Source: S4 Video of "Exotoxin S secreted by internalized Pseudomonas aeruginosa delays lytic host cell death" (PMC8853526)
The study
The authors use live imaging of cultured epithelial cells infected with Pseudomonas aeruginosa to ask how the toxins (effectors) of its type III secretion system (T3SS) relate to life inside host cells and to host cell death.

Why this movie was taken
It compares bacteria with different effectors in human corneal epithelial cells (hTCEpi). Top row: wild-type PAO1 (encodes ExoS, ExoT, ExoY) and PAO1ΔSTY (none of the three). Bottom row: PAO1ΔSY (only ExoT), PAO1ΔTY (only ExoS), PAO1ΔST (only ExoY). Blue: Hoechst, all nuclei. Red, magenta over blue: propidium iodide, nuclei of cells with permeabilized membranes. Green: GFP from a T3SS reporter plasmid in the bacteria. Cells were infected for 3 h, then amikacin, which does not enter intact cells, was added to kill extracellular bacteria. Widefield fluorescence, one image per hour, 4 to 20 h post-infection; each time point is held for several file frames. No printed clock or scale bar.

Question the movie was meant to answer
How do the amount and position of bacterial signal, and the timing of host cell permeabilization, compare among the five strains?

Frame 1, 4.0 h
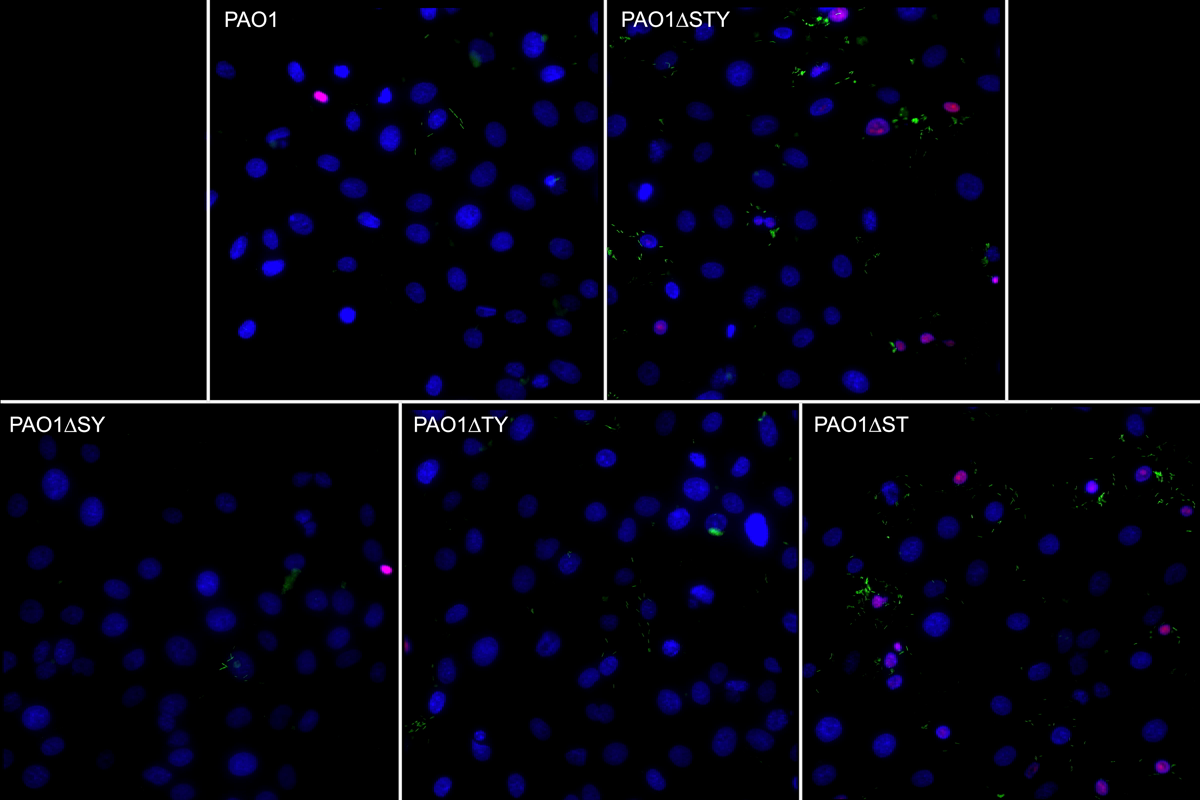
Corneal epithelial cells normally form a barrier that *Pseudomonas* can attach to and enter. The bacterium's T3SS needle inserts a translocon pore into the host membrane and delivers effectors. From other work, ExoS and ExoT each combine RhoGAP and ADP-ribosyltransferase activities; both disrupt actin and have long been credited with limiting uptake, although a recent study found that GAP activity restricts later cytoplasmic replication rather than entry (PMC13367040). ExoY is a nucleotidyl cyclase. All five strains should still build the needle, so the comparison separates effector actions from those of the secretion machinery itself. GFP reports only bacteria with the T3SS switched on, so T3SS-off bacteria go unseen; propidium iodide enters only hosts whose membranes have failed.

One hour after amikacin, the strains already differ. Cells given ΔSTY or ΔST carry many T3SS-on bacteria, scattered or clustered around nuclei, and eight to ten nuclei per field have admitted propidium iodide, several beside bacteria. With wild type, ΔSY or ΔTY, reporter-positive bacteria are sparser and almost every host remains intact. Either ExoS or ExoT thus goes with little early permeabilization, whereas ExoY alone resembles no effectors. These two could be blocking a host death response to the T3SS, reducing uptake, or leaving more bacteria T3SS-off in vacuoles; this frame cannot distinguish them. Some GFP may also persist in killed extracellular bacteria, and permeabilized cells could admit amikacin.

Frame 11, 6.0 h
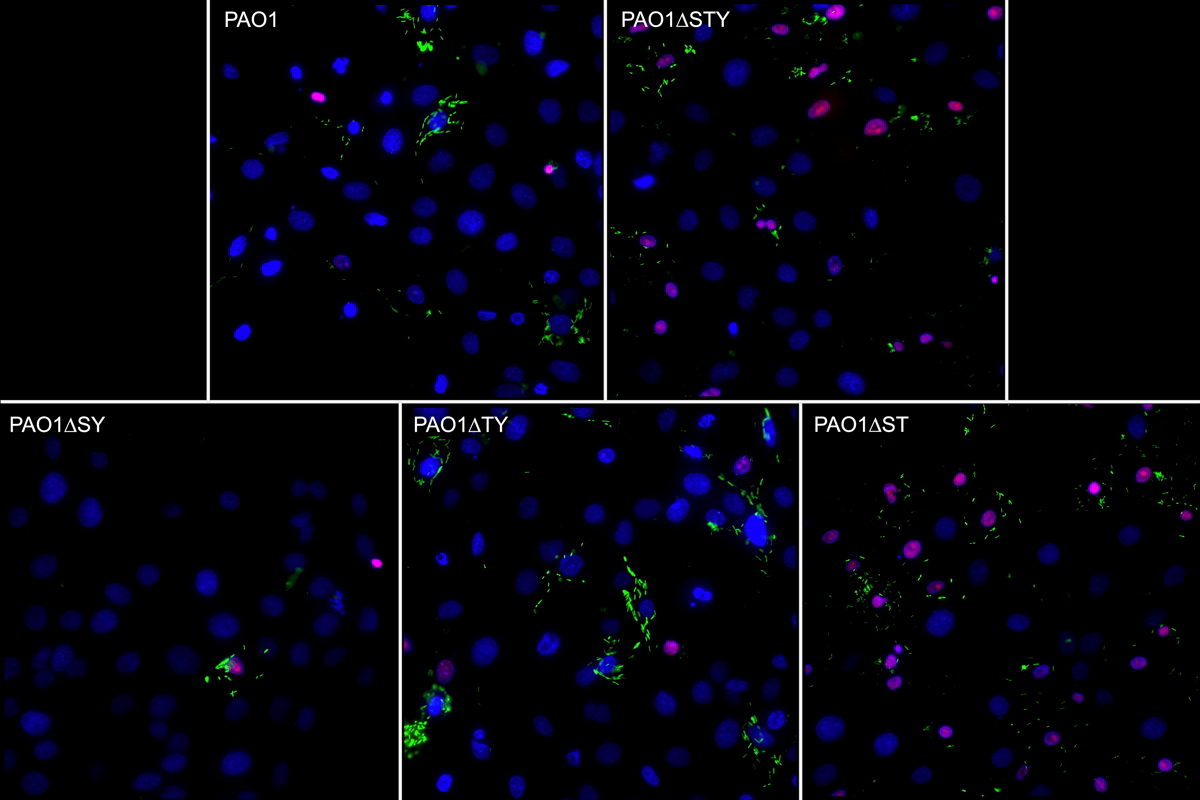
ExoS-producing bacteria are now building up inside hosts that still hold their membranes closed. In ΔTY, sparse rods at 4 h become dense populations in about half a dozen cells by 6 h, spread around nuclei that mostly still exclude propidium iodide; wild type does the same in about three cells. Because amikacin should kill anything outside, this is probably intracellular replication, although T3SS switch-on in previously unseen bacteria would also raise GFP. The separate rods spread through the cell suggest cytosolic bacteria, though no vacuole marker confirms it.

In ΔSTY and ΔST, permeabilized nuclei roughly double. GFP around those already permeabilized at 4 h rises only by about a quarter to a third, while elsewhere in the same fields it doubles (ΔSTY) or rises about fivefold (ΔST). Effector-less bacteria thus also gain signal at first, but mostly around hosts that were still closed at 4 h; amikacin leaking in probably stops the rest, leaving residual GFP. With ExoT alone (ΔSY), the single heavily infected host gains bacteria, then admits propidium iodide by 6 h.

Low uptake alone now explains wild-type and ΔTY survival poorly: heavily loaded hosts remain intact, which favours delayed host death.

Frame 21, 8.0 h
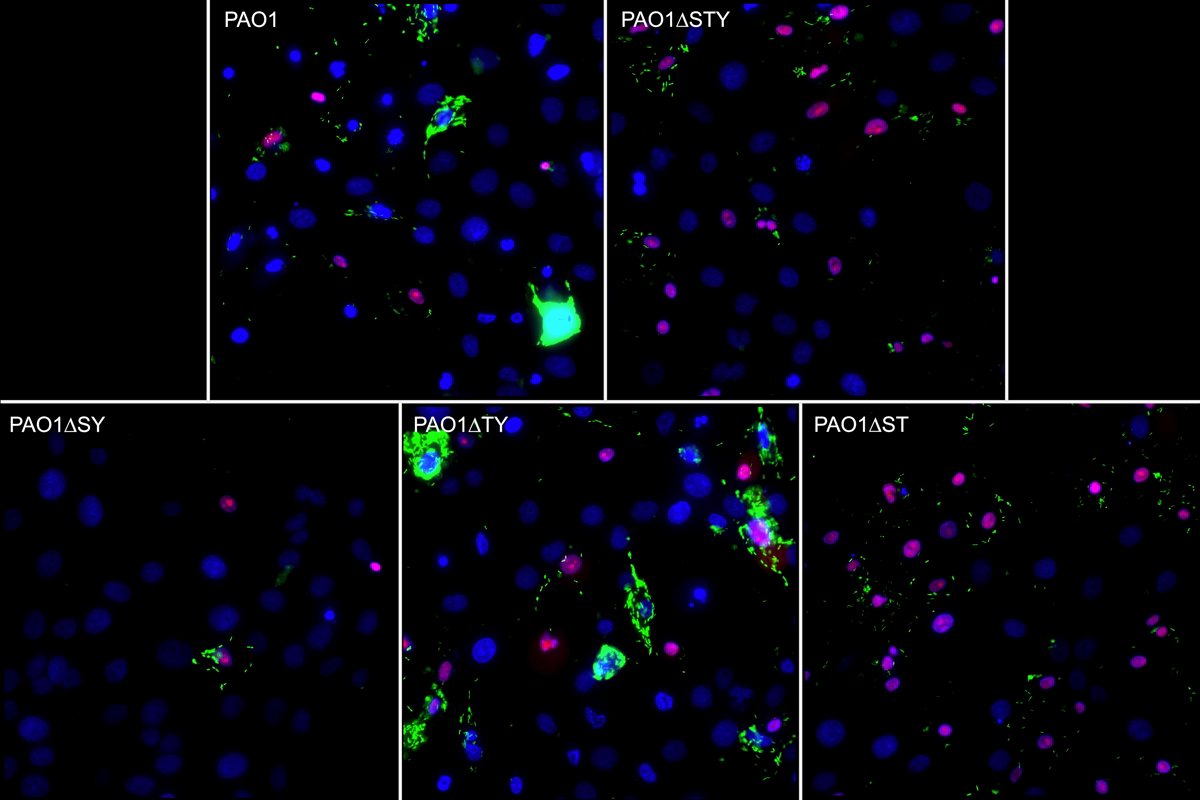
Wild-type and ExoS-only (ΔTY) bacteria are now filling their hosts, probably by continued intracellular replication. In one wild-type-infected cell, separate rods at 6 h become a saturated mass by 8 h, yet its nucleus has not admitted propidium iodide: the dye signal there stays near background despite the intense GFP. The cell body of this host also fills with signal in the nuclear-dye channel, probably a soluble compound held behind the closed membrane; whether it is bacterial, host-made or unbound Hoechst cannot be told here. A packed ΔTY host has become compact and rounded, probably as ExoS or sheer bacterial load disrupts its cytoskeleton.

ExoS delays host death rather than preventing it. Two loaded ΔTY hosts admit propidium iodide by 8 h, part of a rise from about four to eleven permeabilized ΔTY nuclei, and several wild-type and ΔTY hosts with few visible bacteria have also failed, so load alone does not set the timing.

In ΔSTY and ΔST, a few more nuclei become permeabilized while GFP stays nearly flat. The permeabilized ΔSY host likewise gains no bacteria, consistent with amikacin entry ending growth. A second ΔSY nucleus becomes permeabilized without visible reporter-positive bacteria, leaving its cause unclear.

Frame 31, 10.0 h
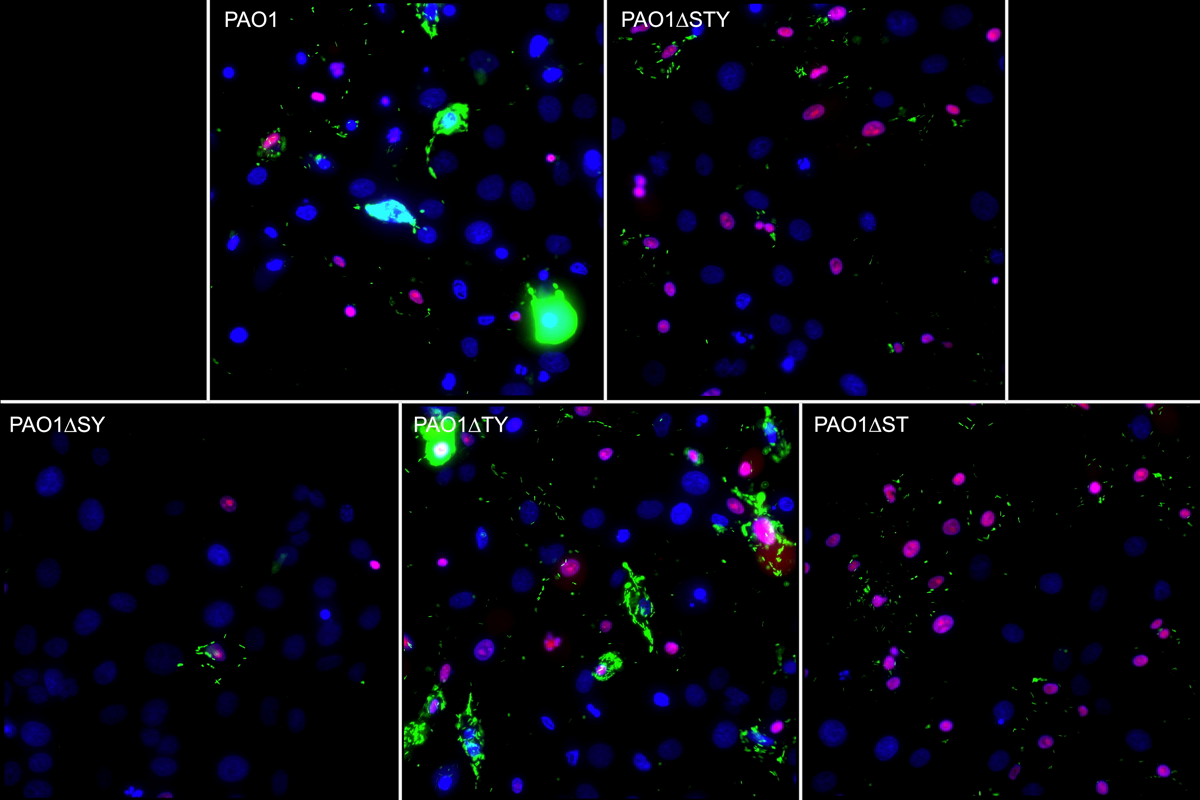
Wild-type bacteria are still multiplying inside intact hosts, now fast enough to follow in one spindle-shaped cell: separate rods at 8 h are denser by 9 h and a saturated mass by 10 h. Its GFP rises about sixfold and then fourfold, at or beyond what the fastest division would give, so rising T3SS expression probably contributes too. As in the first packed host, its cytosol fills with signal in the nuclear-dye channel while its nucleus excludes propidium iodide, so the membrane is still holding small molecules in and out. The most heavily filled wild-type host rounds up, leaving thin attachments, probably as adhesion and actin fail; its nucleus too stays free of dye.

With ExoS alone, another host gains bacteria while intact, but two packed hosts now become permeabilized. The compact one shrinks and loses both GFP and its cytosolic nuclear-dye-channel signal in the hour that propidium iodide enters, consistent with leakage. Faint rods also appear around the nucleus of a previously clean, intact ΔTY host. They may be bacteria that have just left vacuoles and switched on the T3SS, since amikacin outside should stop spread from the dead neighbour.

ΔSTY and ΔST gain few permeabilized nuclei and no bacteria. In ΔSY, permeabilization does not spread, so ExoT alone preserves most hosts without supporting visible bacterial expansion here.

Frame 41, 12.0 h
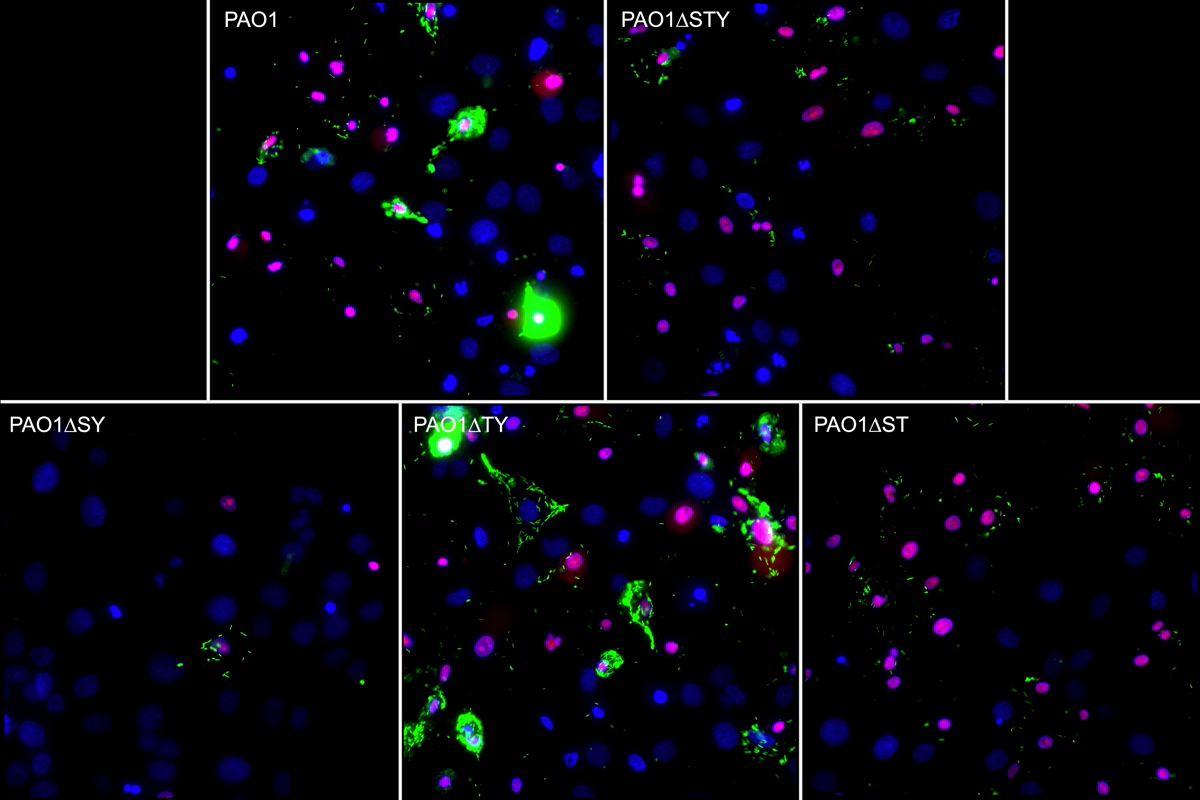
Wild-type-infected hosts have reached the end of their delay. All three conspicuously packed cells, and a fourth cut off by the field edge, had dye-free nuclei at 10 h and admit propidium iodide by 11 h. The spindle-shaped one shrinks and loses much of its GFP within that hour, and its cytosolic nuclear-dye-channel signal vanishes, as expected when a failing membrane releases soluble contents; the large rounded one keeps its GFP but loses that other signal too. Permeabilized wild-type nuclei double from about 10 to 20, nine of them in the first hour, and many of these hosts show few bacteria, so high load is not required. Low-level, T3SS-off or earlier infection, or signals from dying neighbours, could be responsible.

With ExoS alone, the cycle continues out of step. One spread host goes from scattered rods to a network outlining its processes while its nucleus excludes propidium iodide. Another, elongated at 10 h, rounds up by 11 h without dye, and one of its two nuclei admits dye by 12 h, so shape collapse precedes membrane failure. A tall packed host, closed since 6 h, also starts to admit dye as its upper process retracts.

ΔSTY, ΔST and ΔSY barely change, leaving the survivors in those fields mostly stable.

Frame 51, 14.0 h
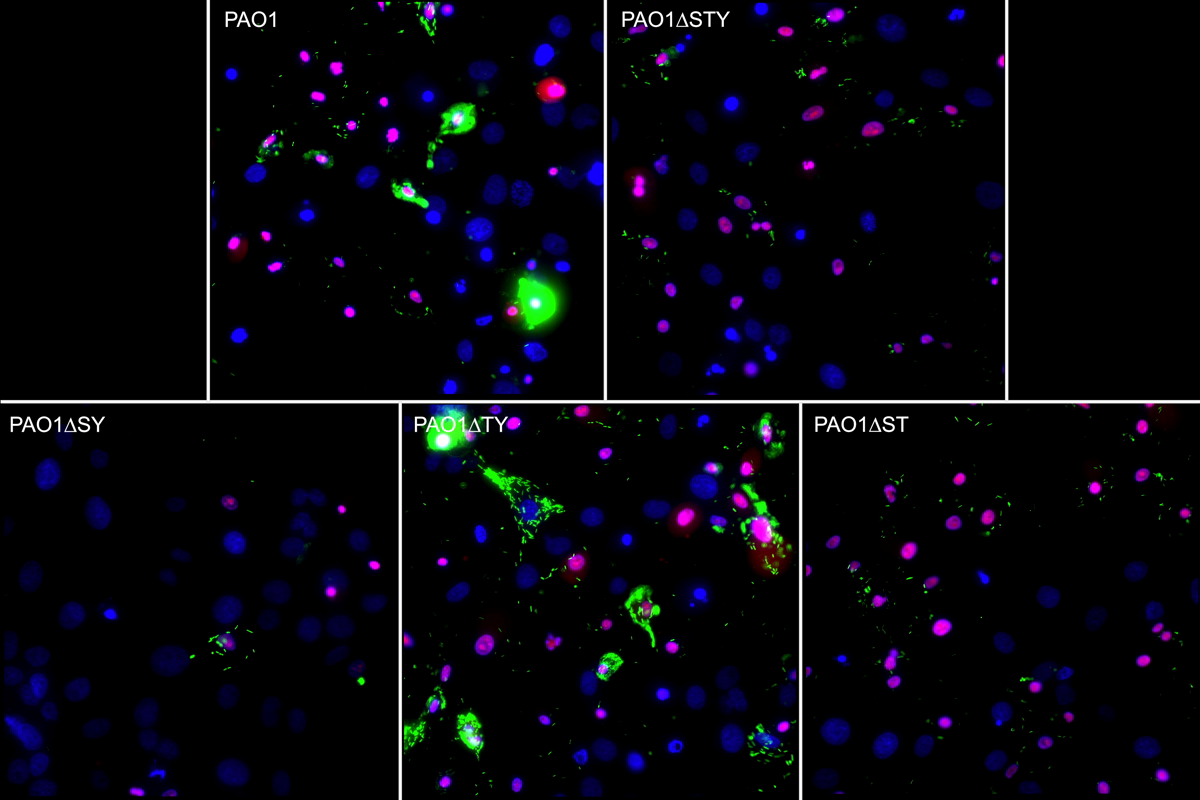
Growth and host death remain uncoupled in time with ExoS alone. The spread ΔTY host still excludes propidium iodide while its bacteria thicken from a loose network into dense tracts, especially in one process. Its total GFP nearly doubles by 13 h and then rises only slightly by 14 h, so growth slows while the membrane still holds. That process broadens and shortens, leaving a few rods beyond its tip, probably as its actin support and adhesion fail. Separate rods fit cytosolic spread, and gain inside a closed cell again favours replication sheltered from amikacin. Meanwhile another loaded ΔTY host becomes clearly permeabilized by 13 h.

Wild-type hosts permeabilized earlier stay packed but do not expand, as expected once amikacin can enter. Another wild-type host, hazy with GFP and closed through 13 h, admits the dye by 14 h; its haze fades and leaves discrete rods, suggesting leakage of GFP released from lysed bacteria, although a focus change could contribute.

Death without bacterial growth continues: ΔSTY gains four or five permeabilized nuclei and ΔST about one. Three ΔSY nuclei also fail without nearby reporter-positive bacteria. All were already small and condensed, so membrane failure may be a late step of apoptosis-like or background death.

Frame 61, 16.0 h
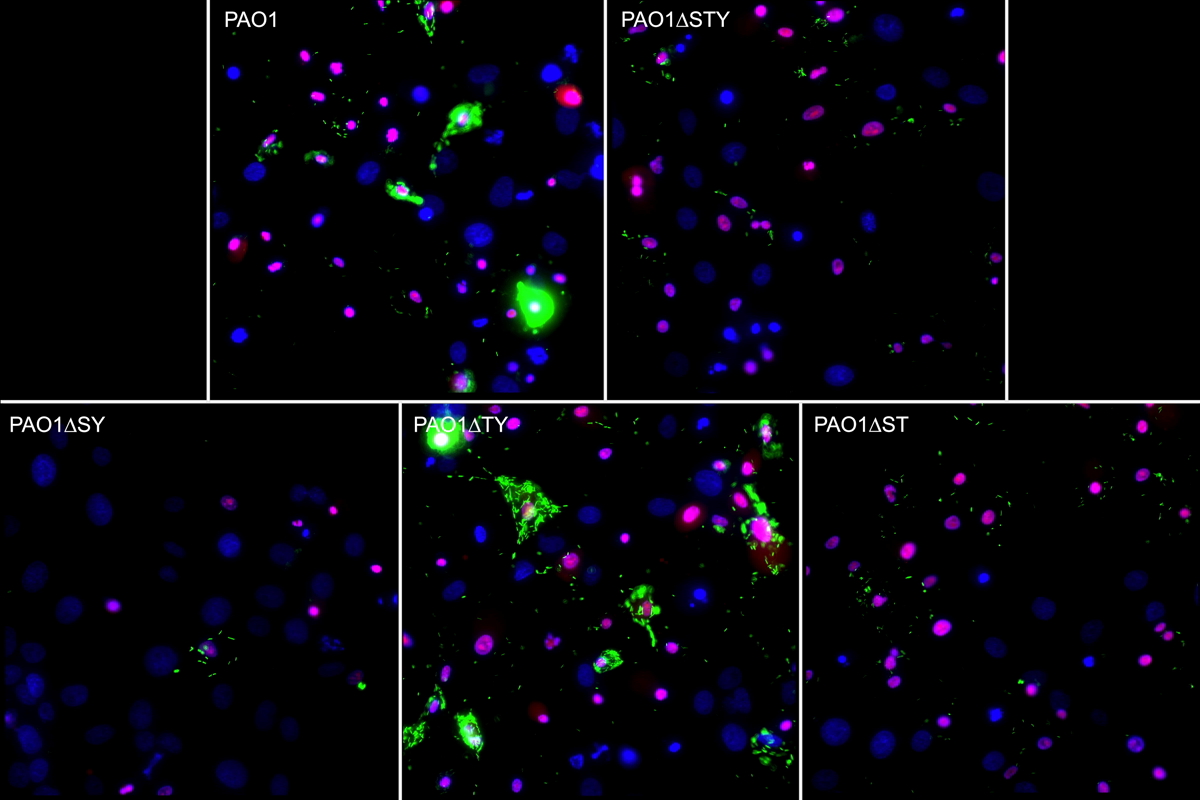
The ExoS-only (ΔTY) host I have been following reaches the end of its delay. Its long process, already shortening at 14 h, is withdrawn by 15 h, leaving a line of rods behind; the nucleus then shows only a first trace of propidium iodide, and by 16 h it admits the dye clearly. Collapse again begins before membrane failure, and the bacterial network remains. Another loaded ΔTY host stays closed, so the timing is still out of step.

A wild-type-infected cell moves faster. It shows no T3SS-on bacteria at 14 h, rods and a faint haze of GFP at 15 h, and is permeabilized by 16 h. Bacteria long present but T3SS-off may have switched on, or replication began late. It is one of about six wild-type nuclei to fail in this interval, most of them small, condensed and without dense GFP nearby.

In ΔSY, a nucleus already compact at 14 h admits dye by 16 h without nearby reporter-positive bacteria, supporting condensation before lysis. ΔSTY and ΔST lose only one or two hosts each. Some intact wild-type, ΔTY and ΔSY nuclei condense into mitosis-like shapes, perhaps survivors dividing, though early apoptosis could look similar.

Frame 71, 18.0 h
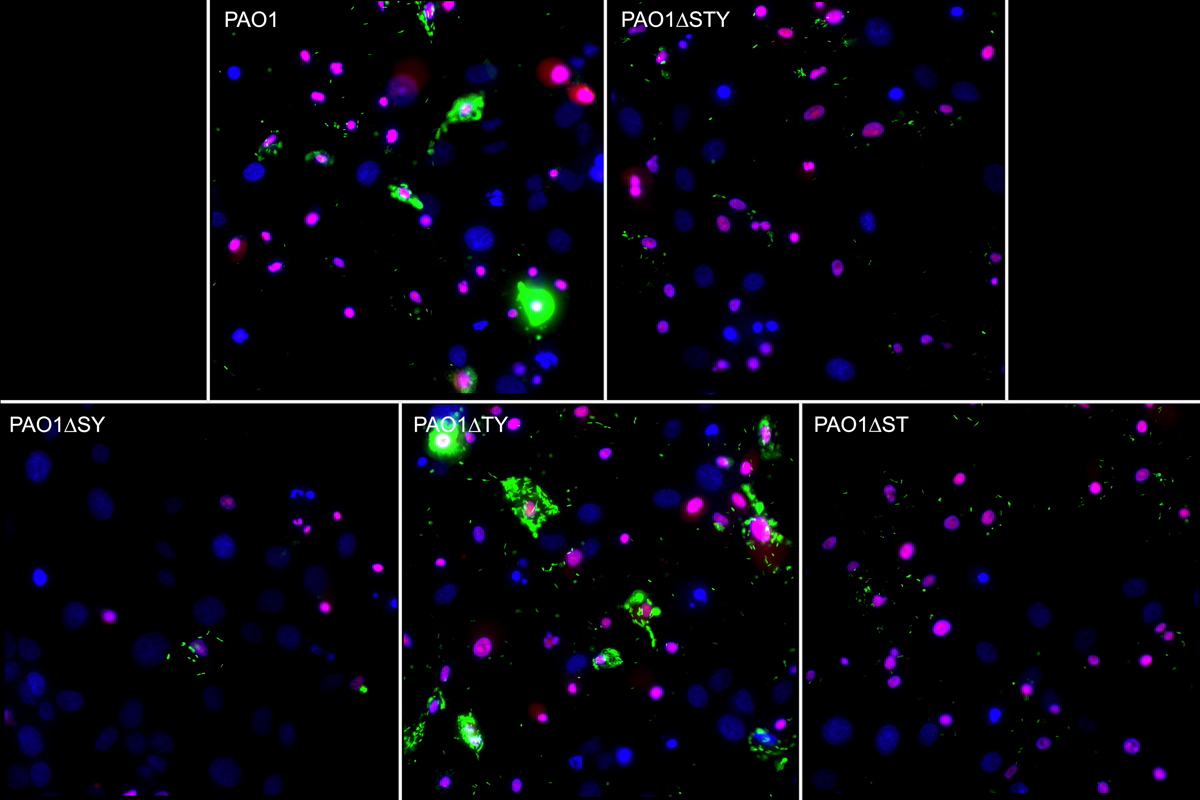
Some survivors are dividing even in the wild-type field, which settles the 16 h doubt for at least two cells. One chromosome plate separates into two daughter nuclei by 17 h and these enlarge by 18 h. A neighbouring condensed nucleus forms a plate at 17 h and then two parallel chromatin masses, as in anaphase or telophase. A ΔTY cell does the same: its condensed chromosomes of 16 h give two daughter nuclei by 18 h. These cells have probably escaped infection or carry few bacteria, although T3SS-off bacteria would be invisible.

Other wild-type hosts still die: three or so more nuclei admit propidium iodide, mostly without dense GFP nearby, including one beside a packed host that was permeabilized earlier.

With ExoS alone (ΔTY), the permeabilized spread host keeps contracting, its bacterial network collapsing into a compact mass while total GFP stays level. This is probably passive detachment and shrinkage of a dead cell. The loaded host near the field's lower edge still shows no clear dye entry.

ΔSTY loses about two more hosts, both already condensed. In ΔSY, a closely paired set of nuclei condenses from 17 h but still excludes dye. ΔST barely changes, and neither strain's bacteria expand.

